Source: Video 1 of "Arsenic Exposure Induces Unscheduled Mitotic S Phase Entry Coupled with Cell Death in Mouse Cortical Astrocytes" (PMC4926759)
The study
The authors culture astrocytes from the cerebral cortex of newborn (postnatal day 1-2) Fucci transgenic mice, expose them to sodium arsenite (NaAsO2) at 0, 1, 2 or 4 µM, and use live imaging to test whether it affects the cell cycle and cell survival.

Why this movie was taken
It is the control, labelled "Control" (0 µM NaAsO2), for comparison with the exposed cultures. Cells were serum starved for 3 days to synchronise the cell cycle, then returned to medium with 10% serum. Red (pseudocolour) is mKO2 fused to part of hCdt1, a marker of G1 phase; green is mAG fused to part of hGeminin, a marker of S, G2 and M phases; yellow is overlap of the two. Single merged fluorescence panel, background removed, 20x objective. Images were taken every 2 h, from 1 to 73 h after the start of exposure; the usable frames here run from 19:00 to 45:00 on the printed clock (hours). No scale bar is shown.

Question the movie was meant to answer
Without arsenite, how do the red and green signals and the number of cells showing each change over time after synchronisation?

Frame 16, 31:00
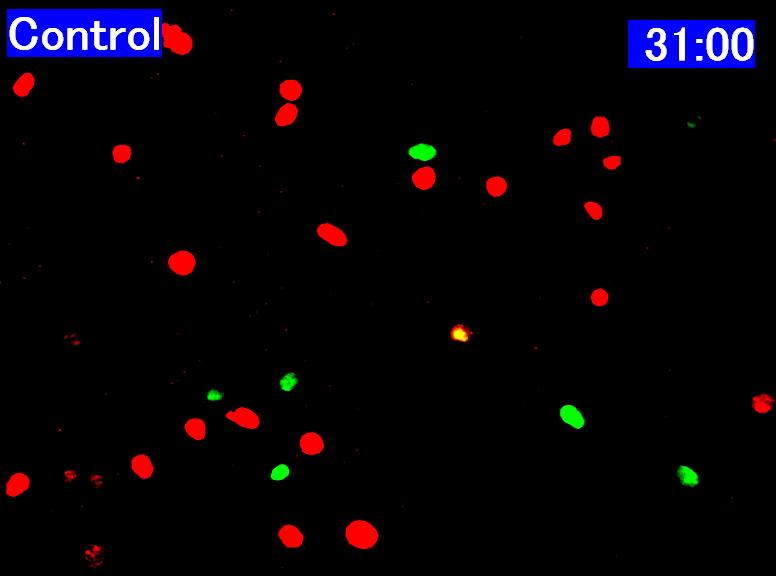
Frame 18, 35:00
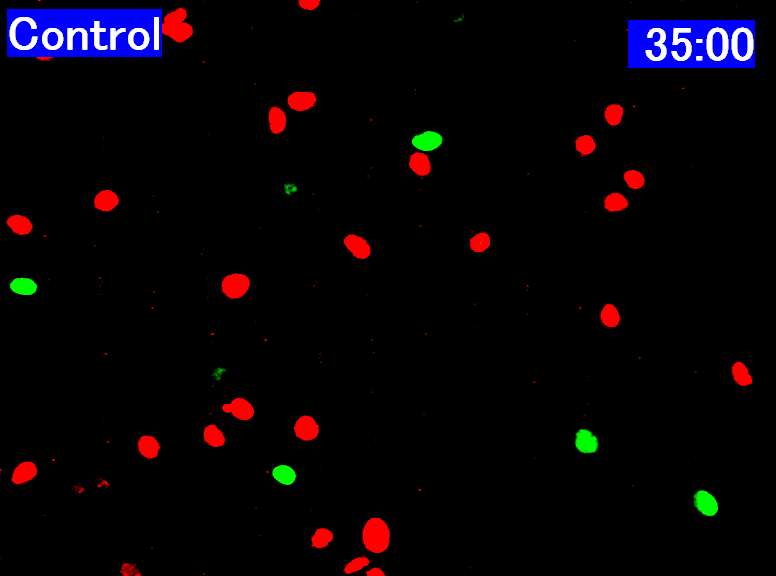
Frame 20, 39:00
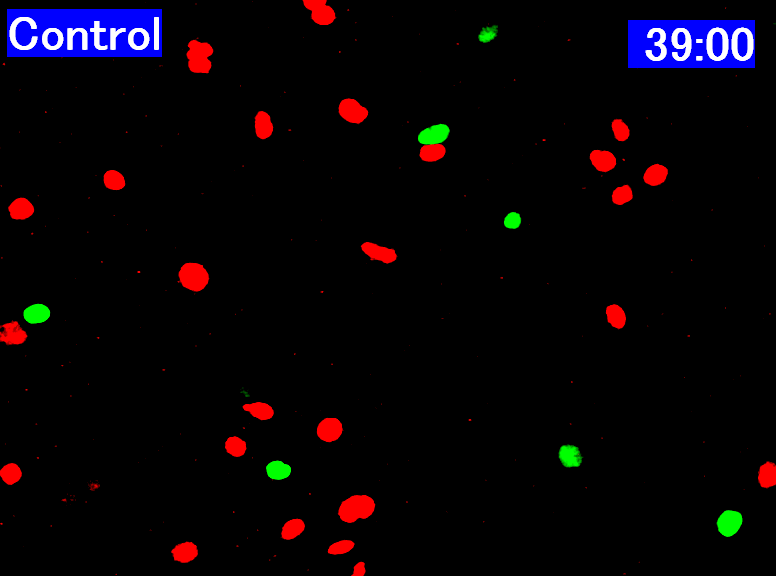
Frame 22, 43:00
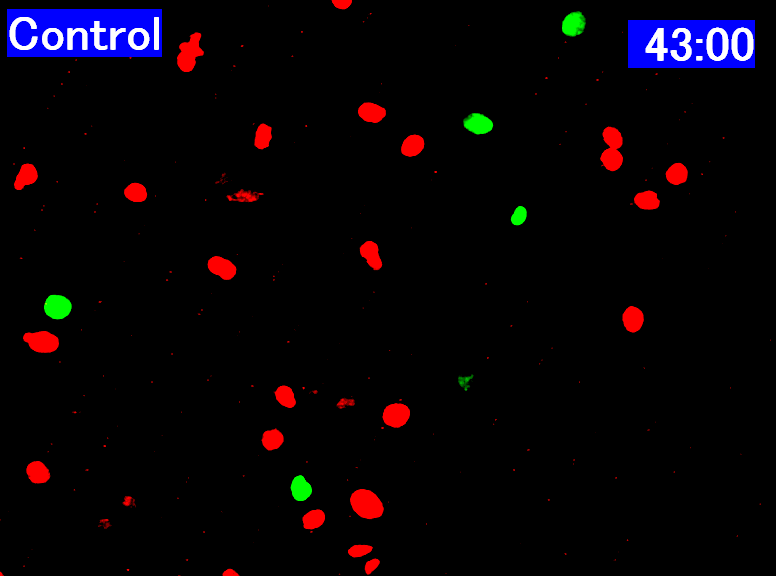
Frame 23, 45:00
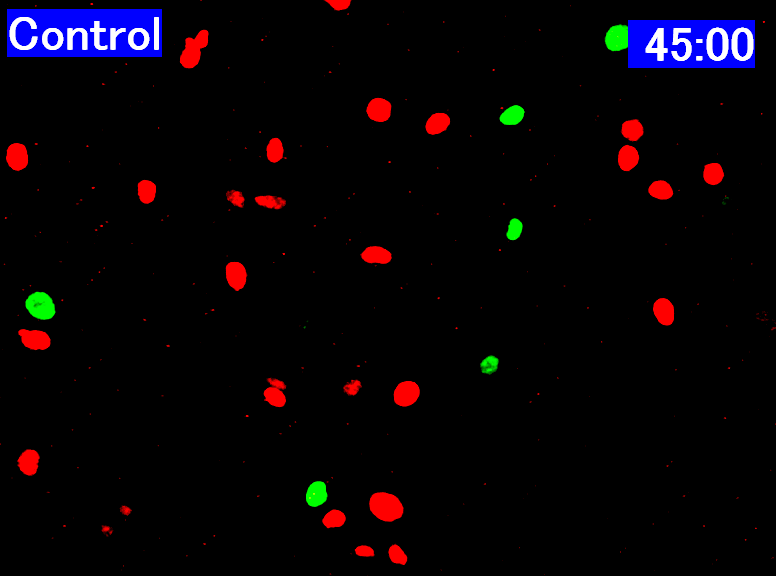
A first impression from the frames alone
Cell loses both reporters soon after the G1/S crossing, and hGeminin comes up at almost the same spot 8-10 h later. Seen: a large, full hCdt1 nucleus at 29 h carries strong overlap at 31 h, only a weak hGeminin patch at 33 h, and nothing from 35 to 41 h. A patch appears within about a nuclear width of that place at 43 h and nearly fills a nucleus at 45 h. The hGeminin at 31 h was well above the cutoff, so its fall looks like a real drop rather than a signal that was always marginal. Known: APC/C-Cdh1 inactivation can be reversed before commitment. hCdt1 stays low if SCF-Skp2 or CRL4 activity continues. Inference: APC/C-Cdh1 may have partly reactivated at S-phase onset and then switched off again, giving an interrupted or two-step entry that both reporters miss. The same weak signal could also belong to a second, unlabelled cell.

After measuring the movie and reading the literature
S-phase marker flickers out, then returns
In one untreated astrocyte nucleus the S-phase marker appears, no signal of either colour is seen for about 8 hours, and a green nucleus then appears at nearly the same place; this may be one ordinary dividing cell whose marker fell below a harsh display cutoff, and the movie gives no support for a cell entering S phase twice.

What could not be tested comes first: raw reporter intensity and bright-field identity are not in these files, so the cause is untested and the identity of the cell across the gap is inferred.

What is seen, in 1 of 1 named cell: a full hCdt1 nucleus at 29 h shows hGeminin overlap at 31 h and only a weaker green patch at 33 h. No nucleus of either colour is found there from 35 to 41 h. Green appears 15 px away at 43 h, grows to 47 h, and is gone by 51 h.

The display limits what this means. Green has 27 levels between black and saturation, and the paper removed background. "Absent" means below a cutoff. Four other green cells held steady or rose in the same frames, so the whole field did not dim. However, the nearest green neighbour did dim, and two faint cells faded out, so a local optical effect is not fully excluded.

Timing favours one uninterrupted cycle. Five other cells with continuous green until it vanished took 8 to 12 frames, about 14-24 h. The target, if one cell, took 18-20 h from first overlap to last loss. Its second green episode alone lasts 6-8 h, shorter than all five. Some automatic runs in the exposed movies are equally short, in part from broken links, so this is support and not proof.

One of 3 other movies has a likely repeat. A Movie 2 cell shows overlap at 21-25 h, faint green to 29 h, nothing at 31-33 h, a speck at 35 h and bright green at 37-41 h. Two new red objects appear at 49 h around the last trace, so it probably divided on schedule. That culture had 1 uM arsenite; there is no second control movie.

Several results go against my reading. Green really fell between 31 and 35 h, which a steadily rising dim reporter does not explain. Four other faint or early green objects faded without a detected return, so return is 1 of 5. The 31-33 h step is unusually long. The target's daughters cannot be assigned, and a chance pair within 60 px is common (46%), though one at 15-24 px is much less so by my arithmetic. Two different cells therefore remain a serious rival at about 26%.

The paper neither describes nor plots such a cell in Figs 2-6; its fate set starts from cells green at 41 h, when this one is dark. The nearest opened paper, PMC12488482, shows a two-step geminin signal after starvation, but its first pulse precedes S phase by hours. Nothing new is established beyond one cell's gap, which I judge chiefly a detection-floor effect.

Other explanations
(a) Two cells: the first lost after 33 h, another red-dark cell turning green at 43 h; about 26%. For: green cells with no visible red parent occur (for example near (261,352)); the 31-33 h step is long; random placement gives at least one gap pair within 60 px in 46% of trials in this movie and 51% in Movie 2. Against: scaling the expected 0.585 pairs by area gives about 0.04 for 15 px and 0.1 for 24 px (my arithmetic); no second body is seen.
(b) Partial APC/C-Cdh1 reactivation, then second inactivation (first reader); about 6%, 0 direct measurements in favour. For: a real fall in mAG display level. Against: normal total length if one cell; Emi1 is thought to lock inactivation. Lack of mKO2 is weak evidence, because the 8 h gap is about as long as mKO2 takes to return after division (first cell: lost at 41 h, patchy red at 49 h).
(c) Local focus or illumination change; about 8%. For: the nearest green neighbour and two dim cells also fade at 31-41 h. Against: other green cells in the same frames do not.

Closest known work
Nearest opened paper: PMC12488482 (passages). After starvation release, a geminin-based APC/C sensor rises transiently at 1-6 h, falls as APC/C reactivates, then rises for good at G1/S. Same: two-step geminin reporter signal after serum starvation. Different: that pulse comes hours before G1/S; here the first signal is at 31 h as hCdt1 falls, and loss is judged only against a display cutoff. What would be new is a pulse at G1/S itself, which is not shown. PMC5983510 (passages): cells can return to quiescence only until APC/C-Cdh1 is inactivated, then Emi1 locks it; argues against reversal. PMC12580303 (passages): Fucci review; overlap at G1/S, and Fucci does not directly monitor DNA synthesis; the passages read do not describe this gap. PMC13079876 (abstract only): Fucci decoding is difficult at low signal-to-noise. PMC5418196 and PMC5007458 (abstracts only): damage-driven exit in G2; different timing and no return.

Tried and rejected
Field-wide dimming: rejected (4 stable or rising green tracks), but the nearest green neighbour did dim. Centroid-voting registration was poor (scores 6-10 of about 33); neighbour-median shifts were used instead. Automated gap search in movie 1: 2 pairs, the second spurious (first hGeminin cell joined to the target's late position); expected by chance 0.585, so the search alone proves nothing. Movie 2: 2 pairs, one inspected (the likely repeat), the other ((454,189), frames 35-37) not inspected; expected 0.713. Movie 3: 3 pairs near (367,405) to (398,433), inspected and judged different cells. Movie 4: at least 6 pairs printed in truncated output, all early in the toxic green wave, viewed only at whole-field scale and not used. Daughter assignment for the target: ambiguous.

